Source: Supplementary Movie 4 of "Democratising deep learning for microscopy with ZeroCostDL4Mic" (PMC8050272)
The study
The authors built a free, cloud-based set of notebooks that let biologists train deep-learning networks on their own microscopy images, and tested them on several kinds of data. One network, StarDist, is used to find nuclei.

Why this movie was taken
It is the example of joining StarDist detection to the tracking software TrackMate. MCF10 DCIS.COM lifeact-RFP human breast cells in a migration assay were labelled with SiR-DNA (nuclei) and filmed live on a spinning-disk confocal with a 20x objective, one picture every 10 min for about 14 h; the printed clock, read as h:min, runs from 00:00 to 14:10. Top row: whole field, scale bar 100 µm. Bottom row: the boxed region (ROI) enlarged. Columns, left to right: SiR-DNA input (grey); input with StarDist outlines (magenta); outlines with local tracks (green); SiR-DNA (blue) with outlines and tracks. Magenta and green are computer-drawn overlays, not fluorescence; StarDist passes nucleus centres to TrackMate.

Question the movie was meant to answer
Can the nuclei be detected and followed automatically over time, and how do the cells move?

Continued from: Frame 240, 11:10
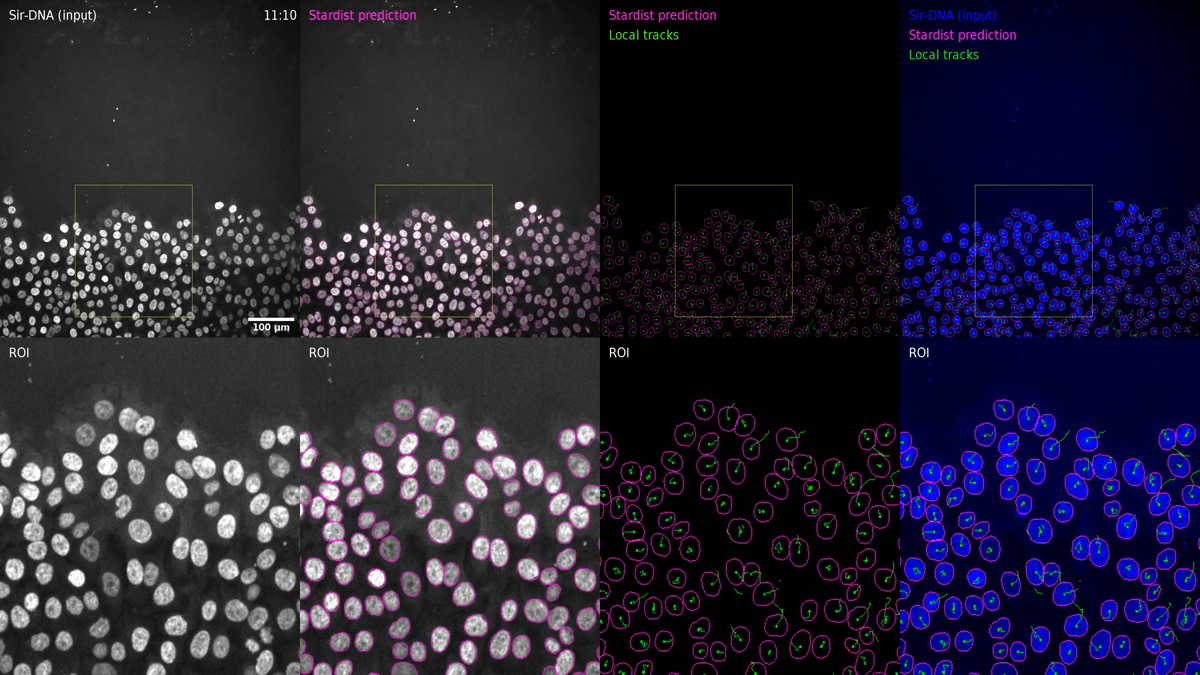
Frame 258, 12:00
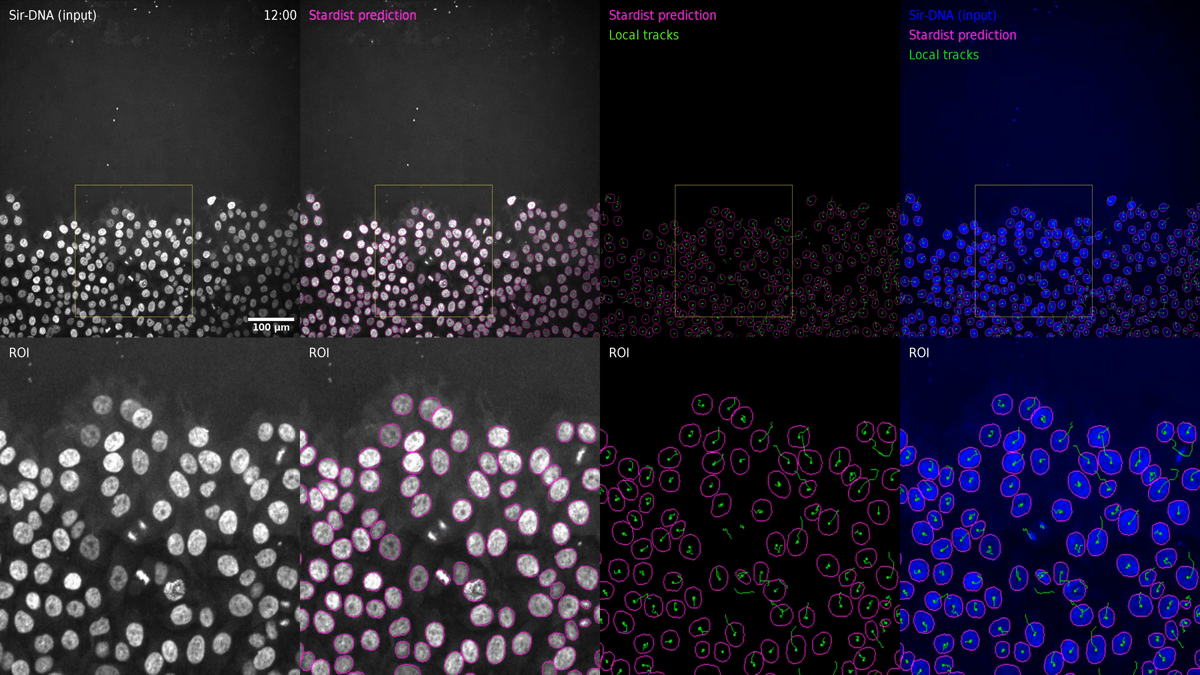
A fresh cluster of mitoses is under way while the front creeps on. Several rows behind the bulge, one cell's chromatin turns coarsely granular at 11:20, clumps at 11:30, holds a metaphase plate at 11:40–11:50 and splits into two sets by 12:00. Anaphase about half an hour after clumping suggests prompt spindle attachment and checkpoint release. A deeper neighbour follows, clumping at 11:50 and aligning by 12:00; the coarsely granular nucleus beside it may be in prophase. A cell near the margin also reaches metaphase by 11:50, and another deep cell goes from a plate at 11:40 to separated sets by 12:00. The clustering could reflect local stretch or chance. StarDist leaves the separating sets behind the bulge unoutlined.

The bright, uniform nucleus stays the same for 50 min at full size, without clumping or fragments, so neither mitotic entry nor pyknosis is supported.

The foremost nucleus gains about 4 µm, its partner almost nothing and the large flank cell about 8 µm, with haze persisting ahead. The lone leader farther along gains about 11 µm. Migration therefore continues at an uneven pace while cells divide.

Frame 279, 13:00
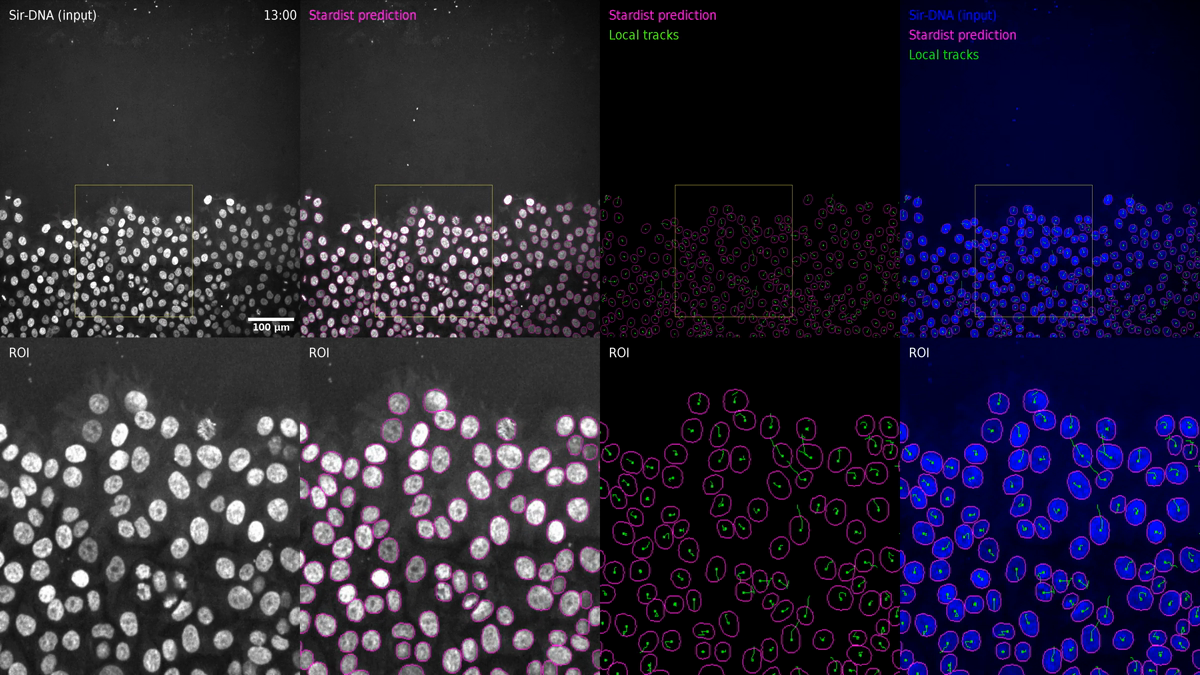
The burst of mitoses is now running to completion while the foremost nuclei slow. The cell in anaphase at 12:00 has re-formed two small nuclei, outlined from about 12:30 and still only about 12 µm apart, so the daughters have barely spread. The aligned neighbour separates its chromosomes around 12:20–12:30, and the suspected prophase nucleus beside it forms a plate by 12:10 and splits around 12:40, confirming that reading. The near-margin plate also gives two dim, small daughters. All four thus appear to pass the spindle checkpoint.

Right at the front, a nucleus next to the bulge breaks into coarse chromatin clumps by 13:00. It is probably in prometaphase, which would temporarily take an edge cell out of crawling, although early death is possible.

The bright, uniform nucleus has now persisted for nearly two hours without shrinking or fragmenting, so pyknosis is unlikely; it is probably an intensely stained interphase nucleus. The large flank cell gains about 6 µm and draws level with the stalled leader, still with haze ahead of both.

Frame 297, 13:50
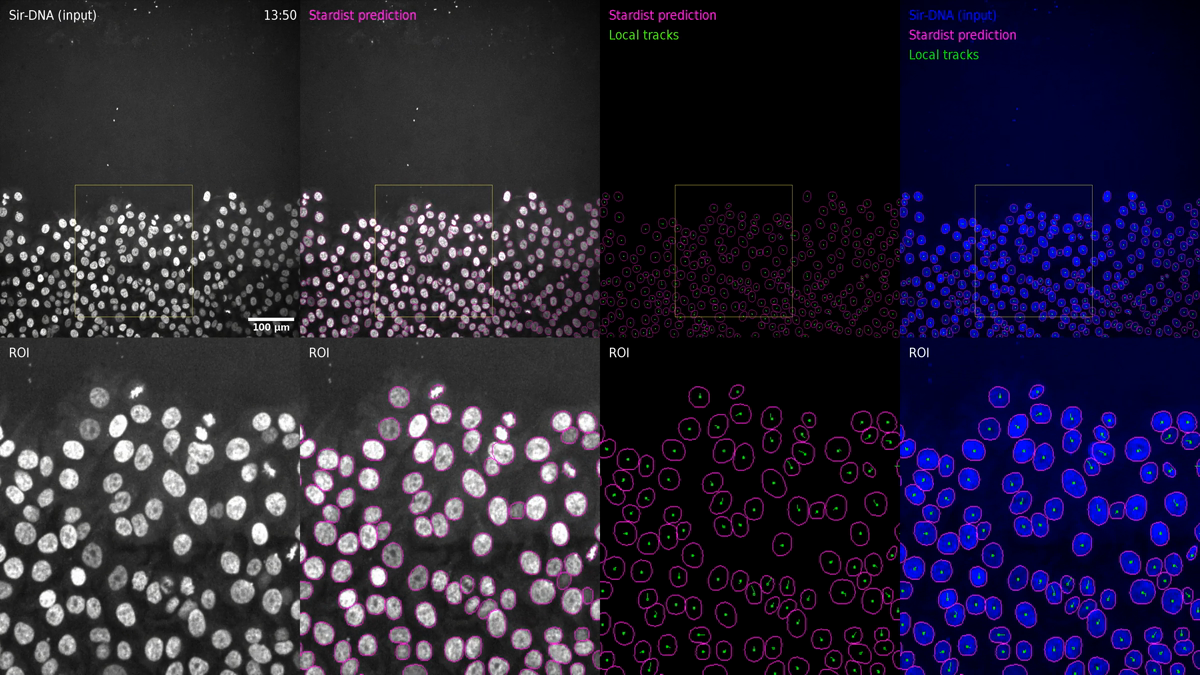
Mitosis has now reached the leading edge, with two front cells entering division. The clumped front nucleus from 13:00 was indeed in prometaphase: its chromosomes form a ring by 13:10, compact by 13:20, and separate into two bars by 13:30, so early death is ruled out. By 13:50 its daughters lie about 13 µm apart, one toward open space and one toward the sheet; this division adds a cell roughly along the direction of advance, unlike the earlier division behind the flank cell.

The large flank cell follows, going from granular chromatin at 13:20 to clumps at 13:30 and a probable oblique metaphase plate by 13:50. Mitotic rounding usually weakens lamellipodial traction, so its crawling is probably paused, while the remaining leader gains about 5 µm. Two cells farther back also condense by 13:40, and a deep cell among the recent daughters clumps at 13:20 and aligns by 13:30.

StarDist misses the flank cell at 13:30 but outlines its plate later. Tracks shorten as the recording runs out of upcoming positions, not because cells slow. The bright, uniform nucleus persists without fragmenting.

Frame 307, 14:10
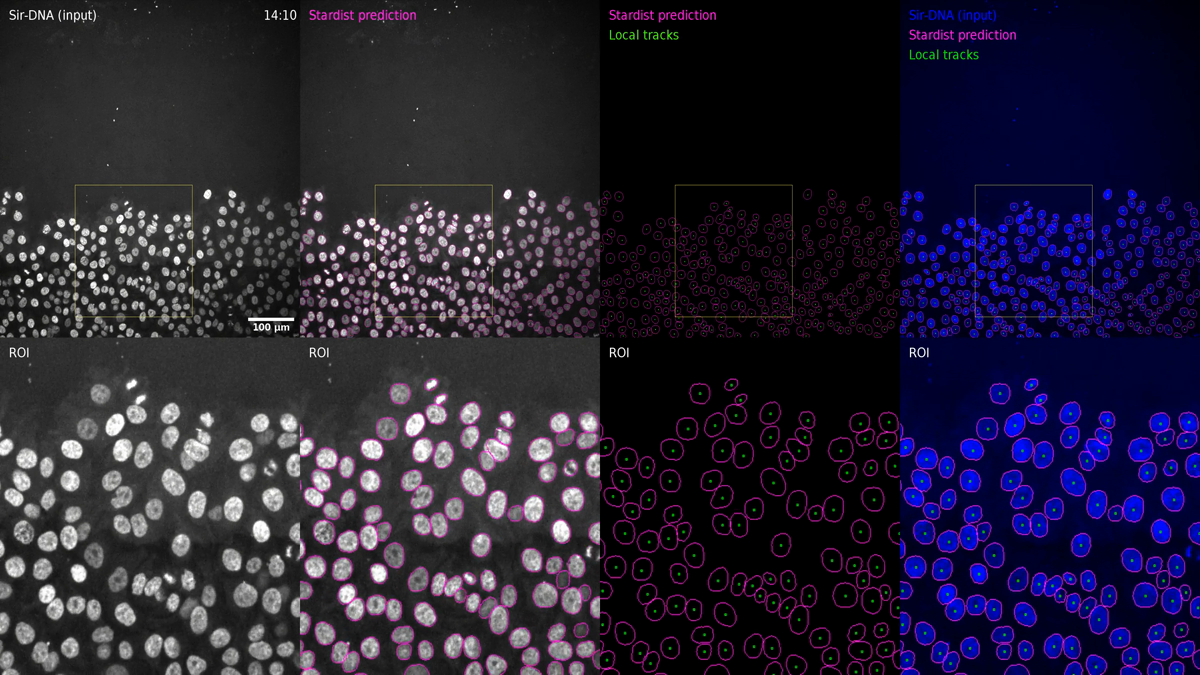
The large flank cell completes the key step of its division at the front: it passes from its plate at 13:50 into anaphase by 14:00, confirming metaphase. Its chromosome sets move from about 11 to 15 µm apart by 14:10, presumably as the spindle elongates. One set faces open space and the other the sheet, so this cell, like the other dividing front cell, adds a nucleus roughly along the direction of advance. The remaining leader moves only about 3 µm, with haze still ahead.

Two plates farther back become paired chromatin masses by 14:10, probably early anaphase, while another nucleus turns coarsely granular, perhaps in prophase. The earlier front daughters are starting to decondense. The bright, uniform nucleus has kept roughly its size and has not fragmented for about three hours, which fits interphase better than death, although its cell-cycle state stays unknown.

StarDist loses the flank cell at 14:00, then outlines both sets at 14:10. Interphase nuclei are followed well, showing uneven, cell-by-cell advance, but lineages through mitosis need checking. Tracks are now points because the recording ends.

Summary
MCF10 DCIS.COM cells spread as a sheet into empty substrate. In other epithelia, edge cells pull with lamellipodia while followers crawl, are towed or are pushed. Across the field the front advanced about 50–130 µm by 14:10. The leader of the initial bulge gained roughly 55 µm (about 4 µm/h), while cells beside it gained about 90–115 µm, so the bulge broadened and levelled locally. The whole front stayed ragged: farther along, a lone leader gained about 130 µm with others behind it, and a deep notch remained elsewhere. The large flank cell moved in surges (level with the leader's partner by 08:00, slow to 09:20, fast to 10:30), which fits shifting traction and neighbour tension.

The cells also divided in bouts. Around the bulge many divided between about 03:00 and 06:30, no clear mitoses appeared from about 07:00 to 09:50, and divisions resumed from 10:00. Most plates reached anaphase within 10–30 minutes, suggesting prompt spindle-checkpoint release; one cell beside the bulge stayed condensed for about two hours before two nuclei appeared. The large flank cell itself divided only at the end, entering mitosis after 13:20 and anaphase by 14:00, half an hour after another front cell. Proliferation therefore added cells while migration continued.

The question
The movie answers it well for interphase and partly for mitosis. At sampled times nearly every nucleus in the ROI is outlined (63 of 64 at 00:00, 82 of 83 at 14:10). Mitosis is the weak point: one of three plates at 03:40, the separating sets at 04:30 and 12:00, and the flank cell at 14:00 are unoutlined, so lineages are unreliable. Cells advance individually and unevenly. In the ROI about three quarters of hourly displacements point toward open space, averaging 4–5 µm/h within about 60 µm of the edge but only about 1 µm/h beyond 160 µm. The slower rear makes pushing from deep rows a less likely main drive. The movie cannot show overall tracking accuracy without manual tracks, and nuclei alone cannot separate crawling from pulling.

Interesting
First, two tips of one sheet behaved differently: the bulge's leaders were outpaced by flank cells although haze, probably cytoplasm, persisted ahead of them, while the lone leader outran its followers until about 07:00. The speeds are clear; the cause is a guess. Elsewhere, followers' pulling helps select leaders (PMC6110746). The lifeact-RFP channel, with traction-force microscopy and laser ablation of followers, would test this.

Second, mitoses came in clusters separated by a lull of nearly three hours. Local stretch could trigger division, or cells could share cycle timing, but chance remains possible with about two dozen events. SiR-DNA can itself block mitotic entry (PMC5962532) and, under illumination, disturb chromosome segregation (PMC10509460), so the dye could contribute to the lull or the two-hour mitosis. A FUCCI reporter, strain maps and dye-free histone-labelled controls across many fields would distinguish these.

Third, both late front divisions placed one daughter toward open space (13:50, 14:10), whereas the second-row cell behind the flank cell divided along the margin at 04:30. Tension or cell shape may orient the spindle; in frog epithelium, division follows cell shape and LGN at junctions (PMC6381790). The axes are fairly clear, but three cells do not make a trend. Spindle and membrane markers, many more divisions, and altered tension or LGN depletion would test this.

